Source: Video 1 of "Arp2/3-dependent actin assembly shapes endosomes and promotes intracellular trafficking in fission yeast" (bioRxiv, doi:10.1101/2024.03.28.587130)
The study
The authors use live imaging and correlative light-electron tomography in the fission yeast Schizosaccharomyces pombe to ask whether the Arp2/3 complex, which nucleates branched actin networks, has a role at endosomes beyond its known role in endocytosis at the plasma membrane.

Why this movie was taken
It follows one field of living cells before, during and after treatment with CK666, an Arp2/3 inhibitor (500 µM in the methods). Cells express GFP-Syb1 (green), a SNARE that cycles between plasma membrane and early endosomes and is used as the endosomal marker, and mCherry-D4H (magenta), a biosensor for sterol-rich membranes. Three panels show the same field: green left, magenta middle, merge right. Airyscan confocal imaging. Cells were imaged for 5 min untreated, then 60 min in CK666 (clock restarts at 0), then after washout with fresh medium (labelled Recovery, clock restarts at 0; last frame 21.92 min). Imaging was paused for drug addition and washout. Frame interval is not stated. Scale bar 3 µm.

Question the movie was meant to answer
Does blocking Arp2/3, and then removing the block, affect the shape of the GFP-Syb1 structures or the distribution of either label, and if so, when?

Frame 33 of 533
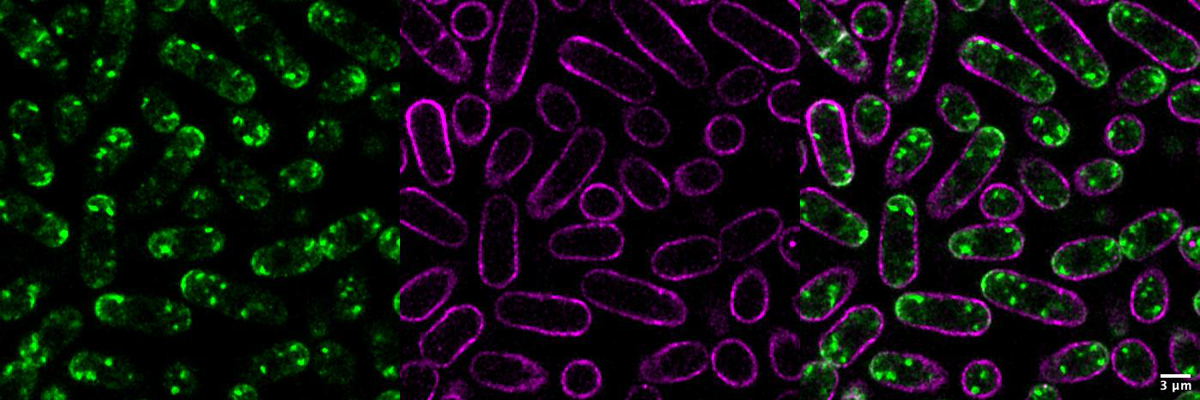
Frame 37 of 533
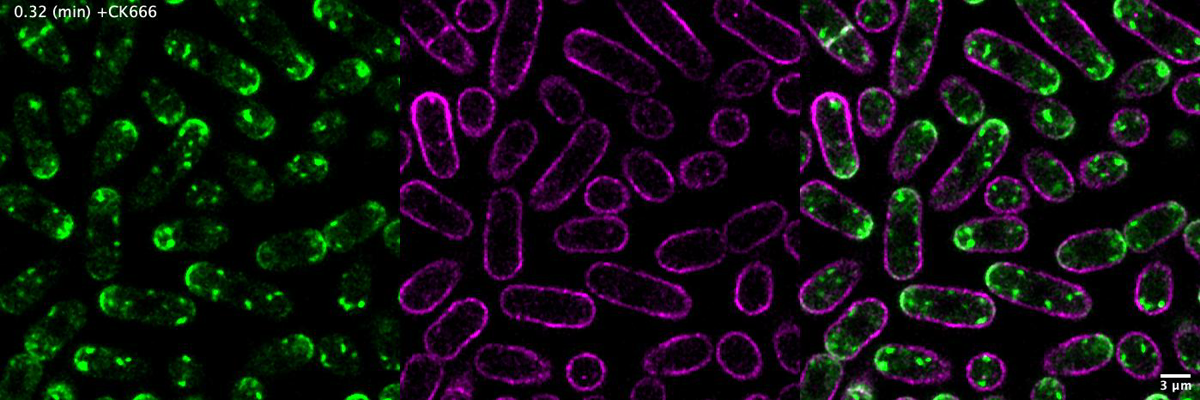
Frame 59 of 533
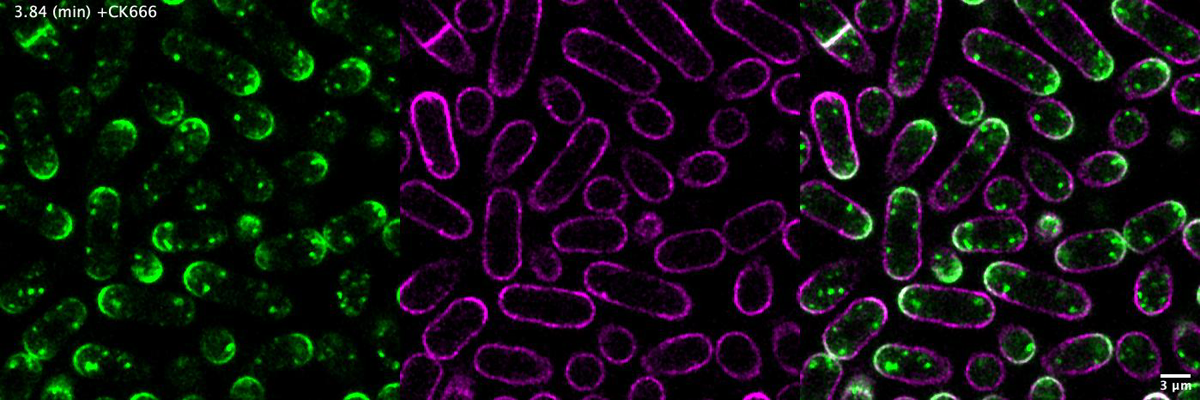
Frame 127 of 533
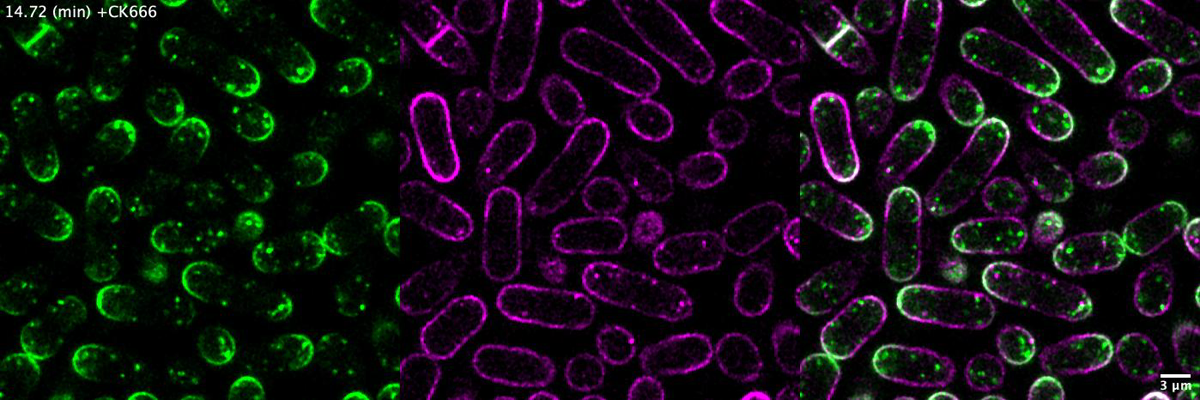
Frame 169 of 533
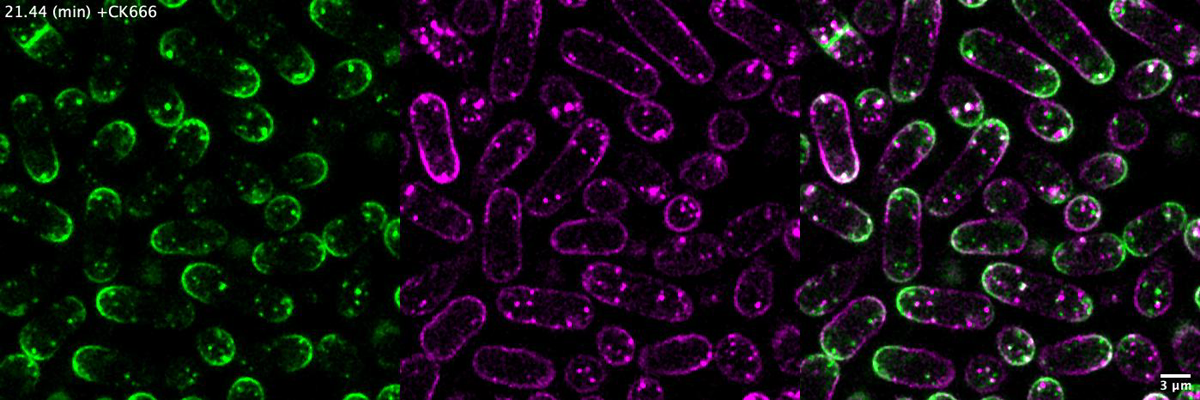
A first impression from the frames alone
Accessible sterol first concentrates at Syb1-capped ends and is then lost from those ends. Seen: D4H rises where Syb1 caps form, peaks near 10 min in drug, then fades there as internal dots multiply, leaving Syb1 alone on the ends and septum by about 21 min. The change from overlap to separation at one membrane site is striking. Known: a transient polar enrichment after CK666 has been reported (PMC7265315). Inference: unretrieved secretory membrane could bring in sterol faster than transport removes it, until a slow or threshold-dependent extraction starts at the most loaded membrane. Altered sterol accessibility could look the same.

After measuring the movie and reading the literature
Sterol signal flips to growing ends, then fades
In one field of fission yeast, within minutes of blocking branched-actin assembly, a sensor for accessible sterol rose in 14 of 14 flat cells at the end that gathers Syb1, where it had been weaker than on the sides, and it later faded from the whole cell surface, not from those ends alone.

Fission yeast grow at their ends by secretion and recover excess membrane by Arp2/3-dependent endocytosis. Two limits come first. No vehicle control, secretion block or second sterol probe exists for this movie, so the cause is untested; and all counts are cells of one field, since the other two movies carry neither sensor nor drug.

Before drug, mCherry-D4H, which reports accessible sterol on the inner face of the plasma membrane, was weaker on the end that later gathers Syb1 than on the side in 14 of 14 flat cells. After CK666 it rose there in 14 of 14 (2.19-fold) and outshone the side in 12 of 14 by about 10 min. The sides fell in 12 of 14, not significantly, and in 5 of 14 the opposite end was brighter still. Across all 24 cells with a valid trace the cap/flank ratio moved the same way, from 0.67 to 1.27, but absolute cap signal rose in only 18; several of the rest are round cross-sections. The one septum filled with D4H in the same minutes. Bleed-through, refocus and display scaling do not explain the flat cells.

The second half of the first reader's account needs correcting. D4H fades from the ends while Syb1 stays, but it fades everywhere. At 21 min the Syb1 end was above its pre-drug level in 12 of 14 flat cells. Caps did lose a slightly larger fraction than sides by then in 11 of 14, but not by 28 min (7 of 14), and half-loss times do not differ. Only the septum matches 'Syb1 alone' soon after 21 min. A load threshold is not established.

The likeliest cause is unretrieved secretory membrane building up where endocytosis normally removes it, followed by known non-vesicular retrieval. Redistribution or altered accessibility is nearly as likely: the paper's perimeter median is unchanged at 10 min, and D4H peaks minutes after Syb1 plateaus.

The preprint shows the white ends in Fig 1A without comment. The same lab reported 'transient D4H enrichment at cell poles' after CK-666 in 2020, with slight depletion at growing poles before drug (PMC7265315). The phenomenon is known; the per-cell time course, inversion and septum are refinements.

One cheap test remains. In Fig S1B about five ltc1-deletion cells have Syb1 on their ends at 10 min with no obvious D4H excess, by eye only. Measuring end-to-side D4H over the first 10 min in wild type, ltc1 deletion and Sec8-depleted cells would separate the explanations. Figs 2-4 and S2-S5 were not opened because the call limit was reached.

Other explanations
1. Redistribution or changed accessibility within the plasma membrane, not added sterol (about 35%).
For: sides fell in 12/14 as ends rose (but p = 0.08); the paper's perimeter median at 10 min is not different from control (Fig 1B, n = 31); D4H and filipin already disagree at poles of untreated cells (PMC7265315).
Against: lipids mix fast, so a standing gradient needs a sustaining process.

2. Ltc1-dependent supply of sterol to poles (about 12%; can overlap with the others).
For: ltc1-deletion poles are D4H-poor before drug and appear so at 10 min of CK666.
Against: about five cells by eye, weaker Syb1 caps, and Ltc1 is a retrograde carrier.

3. Preferential early extraction from loaded ends (about 15%).
For: 11/14 flat cells lost a larger fraction at the cap by 21 min; the septum empties fast.
Against: no difference by 28 min (7/14); half-loss times 14 vs 11 of 25.

4. Response to mock addition or mixing, not Arp2/3 (about 3%): no vehicle movie. Against: PMC7265315 reports the polar phase on CK-666, and the cap/flank ratio falls back to 0.86 after washout (some traces lost).

5. Bleed-through, focus or scaling (under 3%): checks.

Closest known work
PMC7265315 (opened), same lab, nearest. Same: CK-666 causes 'transient D4H enrichment at cell poles', then internal structures within 15 min and membrane clearance in 30-60 min; D4H homogeneous to slightly depleted at growing poles before drug; Syb1 trapped at the membrane by endocytic arrest; ltc1-deletion poles D4H-poor; brefeldin A and Sec8 tests of the final internalisation. What is left as new: a per-cell cortical time course, the end-versus-side inversion (12/14), the link to the Syb1-rich end, the one septum, and the finding that ends are not emptied first. These are refinements. In the passages read it does not test whether the polar phase needs secretion or Ltc1; its videos and figures were not opened.
PMC10078680 (opened): membrane-flow review; secreted membrane could alter local lipids but fast diffusion should mix them.
PMC11437197, PMC4833314 (search abstracts only): secretion-driven flow at ends; membrane insertion at the furrow. Not sterol.

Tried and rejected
- 'Ends emptied first, Syb1 alone by 21 min': not upheld for ends (12/14 still above pre-drug level); a small early excess loss in 11/14 remains on record.
- Load-dependent onset: not supported in flat cells; the all-cell trend is confounded.
- GFP bleed-through: rejected.
- Refocus at the drug pause: rejected for flat cells; for the six cells whose cap D4H fell, focus change is not excluded.
- D4H ring around the apex: brighter shoulders in some cells (2, 9, 24), not others (14, 18, 25). Not pursued.
- Cap/flank ratio after about 25 min: unreliable, internal dots touch the cortex. Recovery not analysed further; some cells left their traces.

